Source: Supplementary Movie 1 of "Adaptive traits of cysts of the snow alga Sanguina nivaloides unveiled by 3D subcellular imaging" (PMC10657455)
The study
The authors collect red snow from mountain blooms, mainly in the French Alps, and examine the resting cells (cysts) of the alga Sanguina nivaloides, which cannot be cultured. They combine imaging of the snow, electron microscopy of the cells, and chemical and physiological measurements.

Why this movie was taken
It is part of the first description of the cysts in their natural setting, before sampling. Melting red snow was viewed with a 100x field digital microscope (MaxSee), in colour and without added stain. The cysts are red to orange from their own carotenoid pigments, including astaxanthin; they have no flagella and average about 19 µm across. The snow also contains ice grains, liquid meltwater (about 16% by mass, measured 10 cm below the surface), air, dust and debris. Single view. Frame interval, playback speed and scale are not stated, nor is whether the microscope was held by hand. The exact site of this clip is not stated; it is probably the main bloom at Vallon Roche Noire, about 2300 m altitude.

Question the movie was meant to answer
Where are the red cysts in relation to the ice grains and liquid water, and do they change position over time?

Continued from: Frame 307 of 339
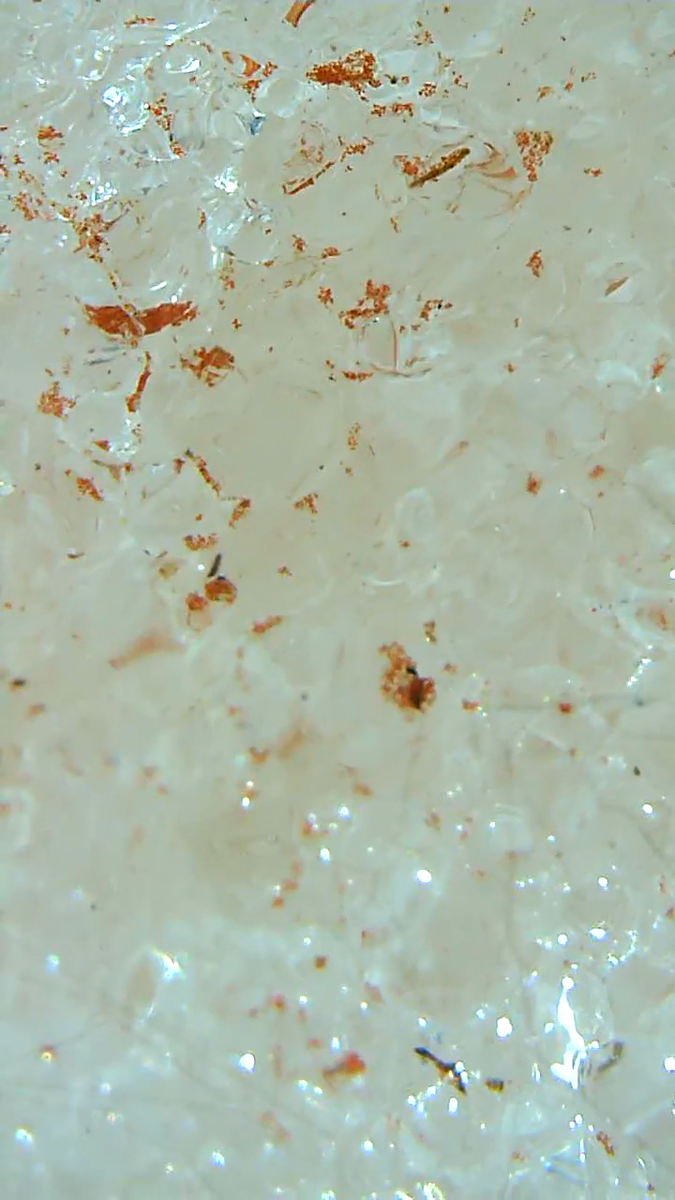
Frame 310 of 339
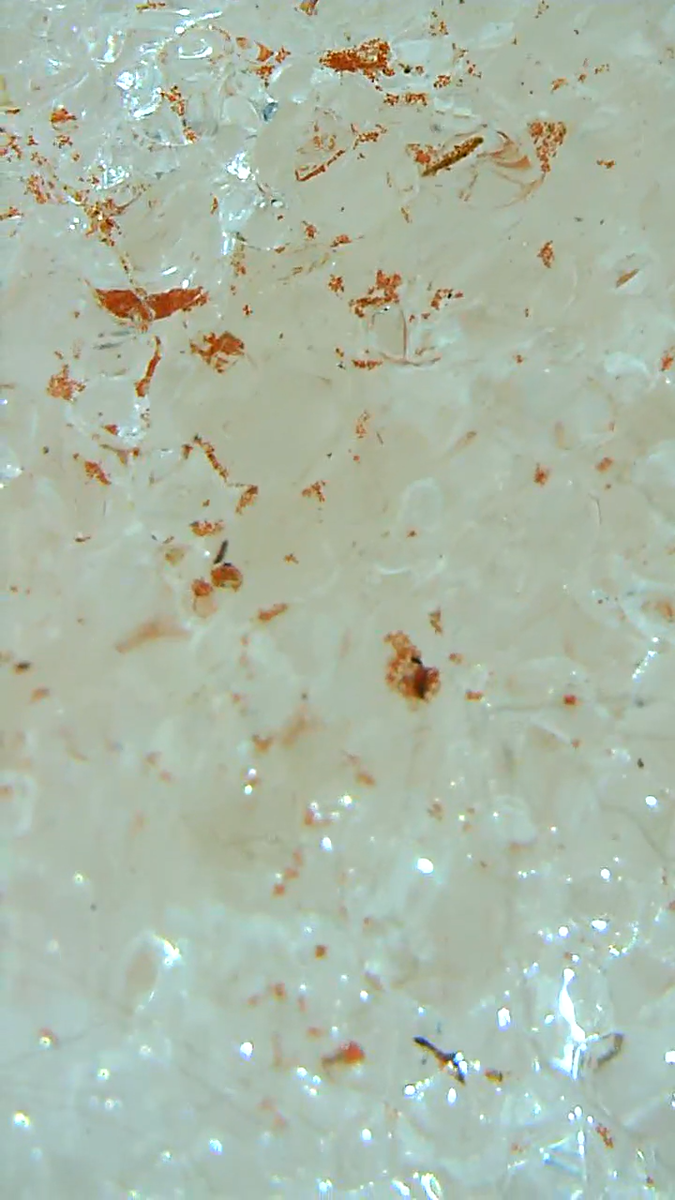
Most cysts again hold their places among the ice grains over these few frames. Aggregates, grains and debris shift and turn together, so the view has moved and the cells have not been carried through the snow. The left-hand clump keeps its filled seam and streaked end, the angular group below it keeps its pale gaps, and the lacy sheet in the rearranged pore keeps its dense edge. Only the compact patch just upstream of the gap continues to narrow slightly, and since it sits among curved bright surfaces while the view turns, this may be a change in refraction rather than a loss of cells.

The groups hold together even as the whole view shifts, which fits cysts lodged in narrow grain contacts and thin water films. It is not a test of how strongly they are held, because the movement may be only the microscope's. The quiet phase in the liquid films therefore probably continues, although slow drainage or melting would not show over so short a time.

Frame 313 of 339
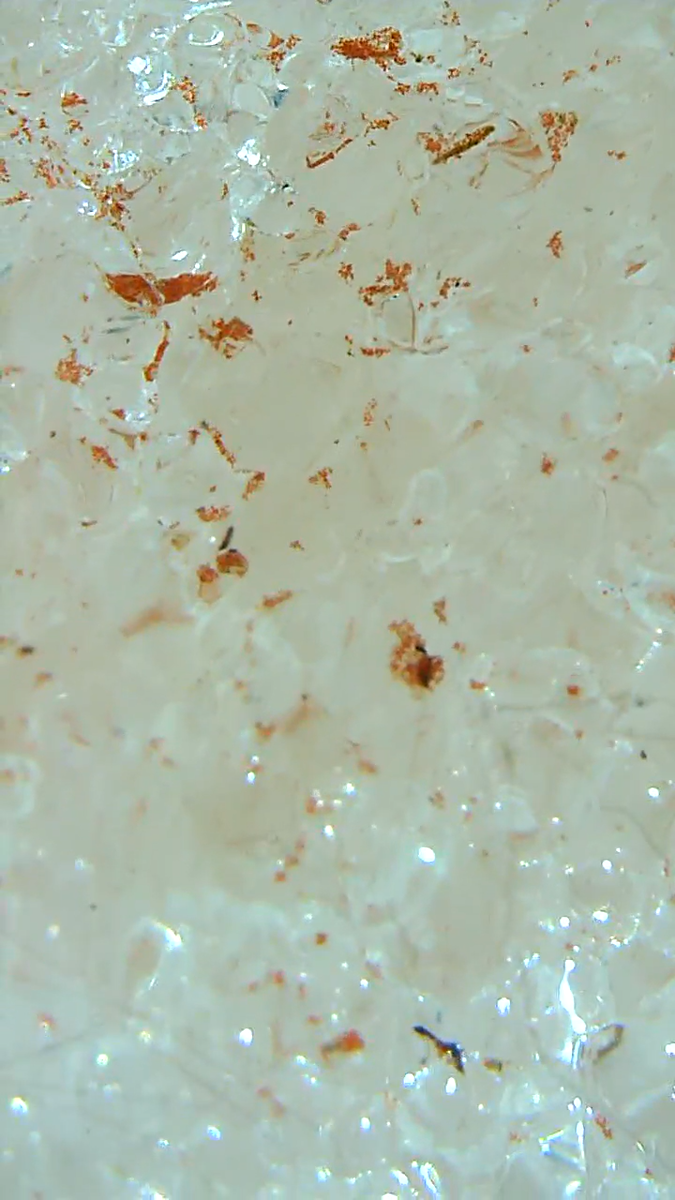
Most cysts remain lodged among the ice grains over these few frames. Cysts, grains and debris again shift and turn together, so the change is mainly in the view and not transport by meltwater. The left-hand clump keeps its filled seam and streaked end, the angular group below keeps its pale gaps, and the beaded chain and the two-lobed, debris-bound aggregate keep their neighbours. In the rearranged pore the dense edge persists, but the lacy sheet beside it contracts a little, and the compact patch upstream of the gap goes on narrowing.

The changes stay within the connected passage below the large upper clump, so a film there may be starting to adjust. The turning view through curved water could produce the same effect. Elsewhere the liquid films are probably stable for now, with capillary forces and narrow grain contacts holding the cysts. So short an interval cannot rule out slow drainage or melting, and adds no new test of how firmly the cysts are held.

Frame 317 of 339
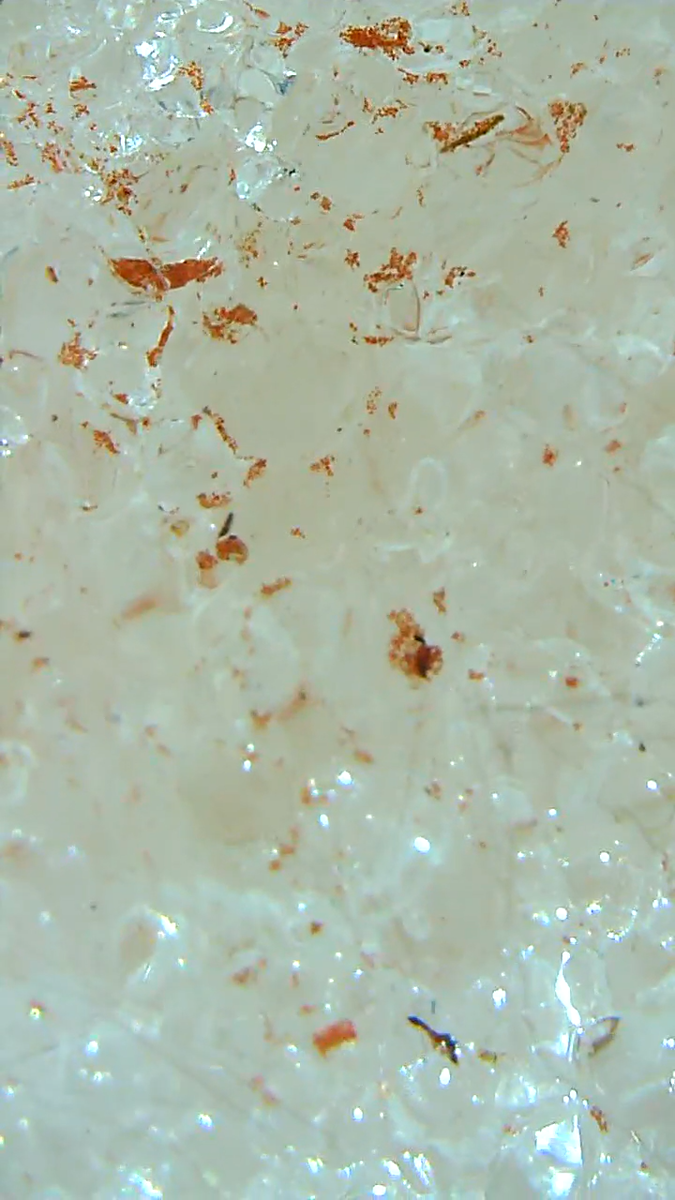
The quiet phase ends as the liquid films probably jump to a new arrangement around several grains at once. Within a single frame step midway through the interval, the dense edge of the lacy sheet in the rearranged pore breaks up with a bright glint, and by the next frame only a thin, curved line of cysts is left. In that same step, pigmented streaks vanish on one side of the bright, rounded grain nearby and faint slivers appear on its other side, above the left-hand clump. The angular group below the clump flattens. Far below, among the lower grains, the block-shaped patch beside the dark, branched debris fills in where its lower side had been grey.

Simultaneous change at distant sites suggests connected water; in other porous media, a meniscus that escapes a narrow throat can shift the fluid in many pores at once (PMC5496895). The whole view was also moving fast during these frames, so a jolt to the snow may have set it off. No cysts are seen crossing between sites, and pigment appears as readily as it disappears, so much of the change is probably refraction through newly shaped water or bubbles, with some loose cysts perhaps redistributed.

The left-hand clump, the beaded chain and the debris-bound aggregates stay put, so retention remains strongly local.

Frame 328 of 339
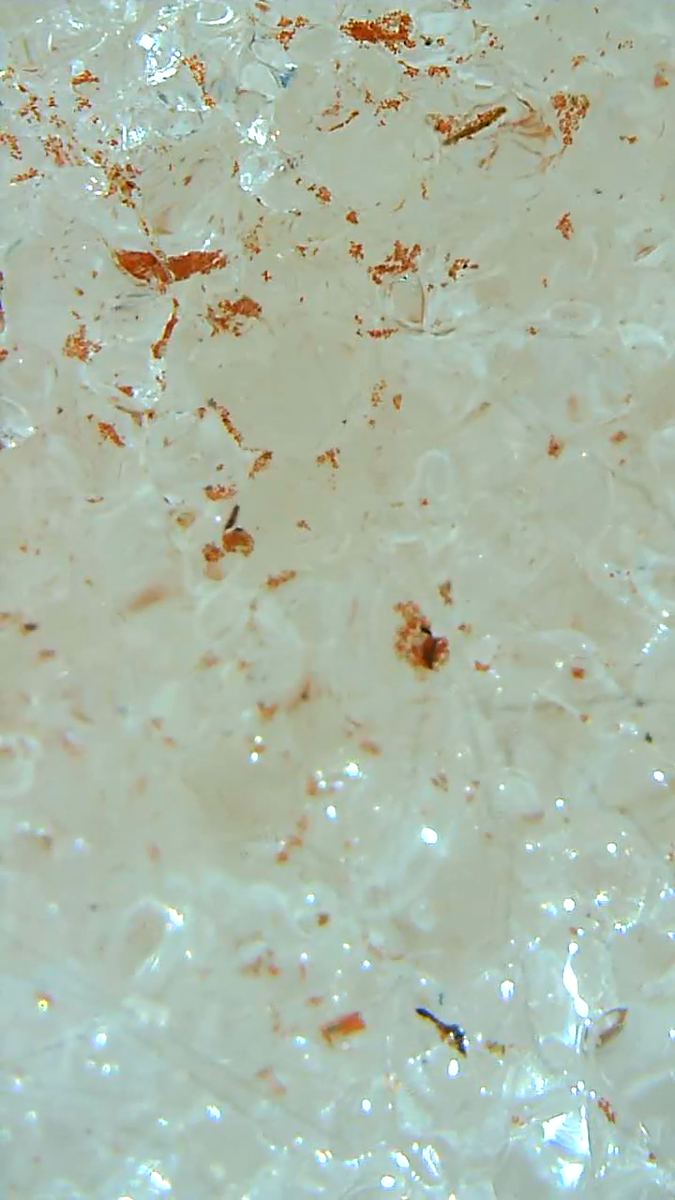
The liquid films probably settle again after the recent jump, leaving most cysts held where it left them. The thin, curved line of cysts in the rearranged pore and the slivers above the left-hand clump both remain, and a faint triangular patch just above that clump strengthens slowly. The beaded chain and the debris-bound aggregates keep their neighbours, moving only with the whole view. The angular group below the clump gains a small separate piece at its edge soon after the jump, then holds.

Among the lower grains, the block-shaped pigmented patch beside the dark, branched debris, which had filled in during the jump, gradually turns grey again along its lower side while its outline hardly changes. No cysts are seen leaving. The grey area had been present before the jump, so a water film or small bubble creeping back over the patch and altering refraction is more likely than washout, though cysts parting within it could look the same. Pigment loss from living cells would be far too slow. Such changes show that apparent pigment density here cannot be read directly as cell number.

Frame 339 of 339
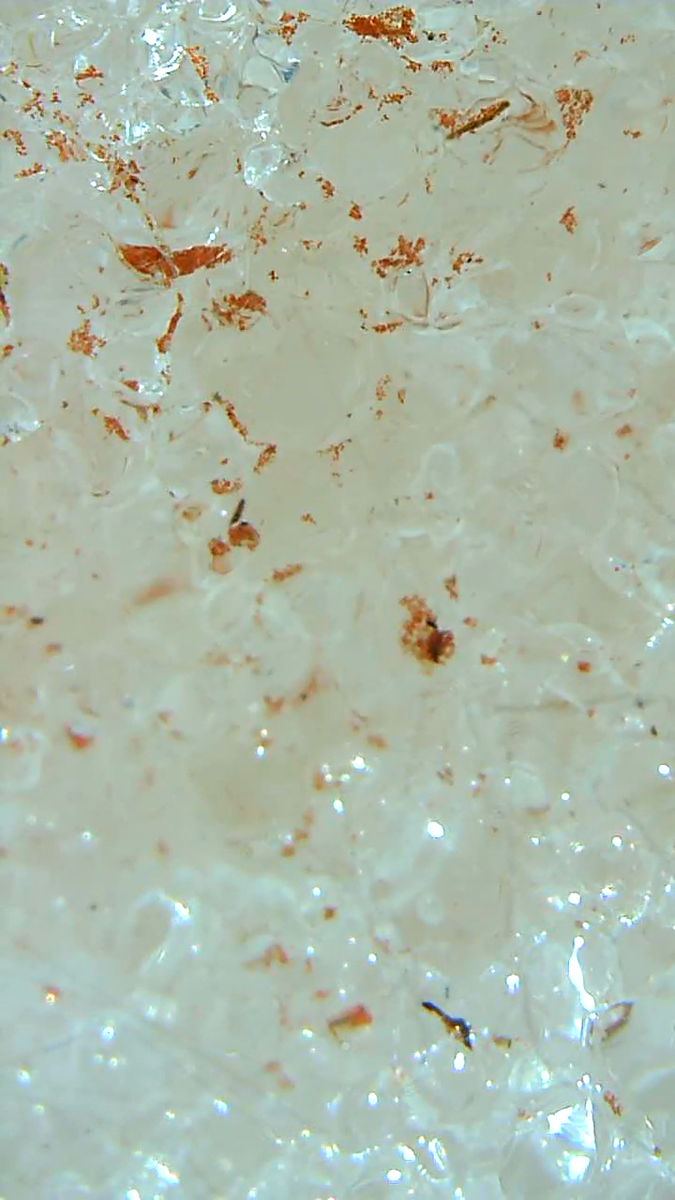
The cysts end the movie much as the last jump left them, lodged between ice grains, with only small local changes. The curved line in the rearranged pore, the left-hand clump, the beaded chain and the large debris-bound aggregate keep their neighbours, sharing only the drift of the view.

The block-shaped patch keeps turning grey along its lower side, leaving the pigment mainly on the upper and far edges. No cysts are seen leaving, so a shifting water film or bubble remains likelier than washout. Toward the left edge, a faint patch becomes more strongly coloured, probably through clearer optics or a change in depth. Late on, the small group beside the beaded chain's lower end seems to thin and flatten, perhaps as its water film adjusts.

Across the movie, most cysts hold position while loose groups travel in turn through one gap between grains, round a grain edge and lodge in the pore beyond. Debris drifts passively too, and no cyst moves on its own, so streams of meltwater are the likely carrier even though the water itself is transparent. Separate, one-step changes at several sites are better explained by water or bubble surfaces jumping to new shapes than by cells moving.

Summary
*Sanguina nivaloides* cysts live in melting snow as non-swimming resting cells, so ice, water and debris determine where they lie. At frame 1 they form clumps, chains and arcs that appear to follow grain edges, while clear grain interiors look largely pigment-free. Most groups remain lodged throughout, probably by capillary films and narrow grain contacts.

Loose groups travel. Below the large upper clump, cysts gather upstream of a gap, cross it, round the edge of a clear grain and lodge in the pore beyond. Such transits run at about frames 69–79, 82–97 and 188–218, and a batch crosses the gap at 158–179. Another fragment drifts and is caught right of the centre by frame 57, and a pale flake of debris drifts past at 154–179. These are probably streams of meltwater over the ice.

A second kind of change is sudden. The pore's pigment changes within one frame step at 180–181, 256–257 and 314–315, the last two together with other sites. Moving water or bubble surfaces, seen through refraction, explain these better than cell transport. The left-hand clump instead widens gradually, about doubling in width by frame 265. The drift and roughly six-degree turn shared by cysts, ice and debris are movement of the view.

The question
The movie answers both parts, within limits. Visible cysts lie mainly between or along ice grains, sometimes against debris; frames 1, 136 and 339 show this best. A single view cannot place every cyst in depth, or separate cells on grain surfaces from cells within ice. Liquid water is transparent here, so residence in water films is inferred, though it agrees with other work on snow algae (PMC7232433).

Most groups keep their neighbours, while loose ones change position along shared routes; frames 58–97 and 185–218 give the strongest evidence, because single pieces can be followed. Swimming is not seen. Without scale or timing, speeds cannot be given.

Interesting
1. Successive groups follow one route and lodge in one pore. Meltwater streams may collect cysts at particular grain contacts, keeping them in wet, nutrient-supplied places. I am confident of the transport, moderately confident that water drives it, and unsure of the benefit. Timed, scaled imaging with dyed meltwater and cyst-sized beads would test it.

2. Distant groups change in one frame step around frame 315, when the view is also moving fast. Connected menisci may have jumped, perhaps after a jolt. I am confident that the changes coincide, moderately confident of a shared water event, and think much of the apparent pigment change is refraction. High-speed, depth-resolved imaging on a fixed mount would separate the two.

3. The left-hand clump grows from a compact patch at frame 1 into a broad, winged one by 265. Water wedges may concentrate cysts, which could then absorb more sunlight and enhance local melting; a moving film could also merely uncover them, since no cysts are followed into the clump. I am confident of the change in shape, but unsure about accumulation and melting. Temperature mapping, compared with pigment-free snow, would test it.

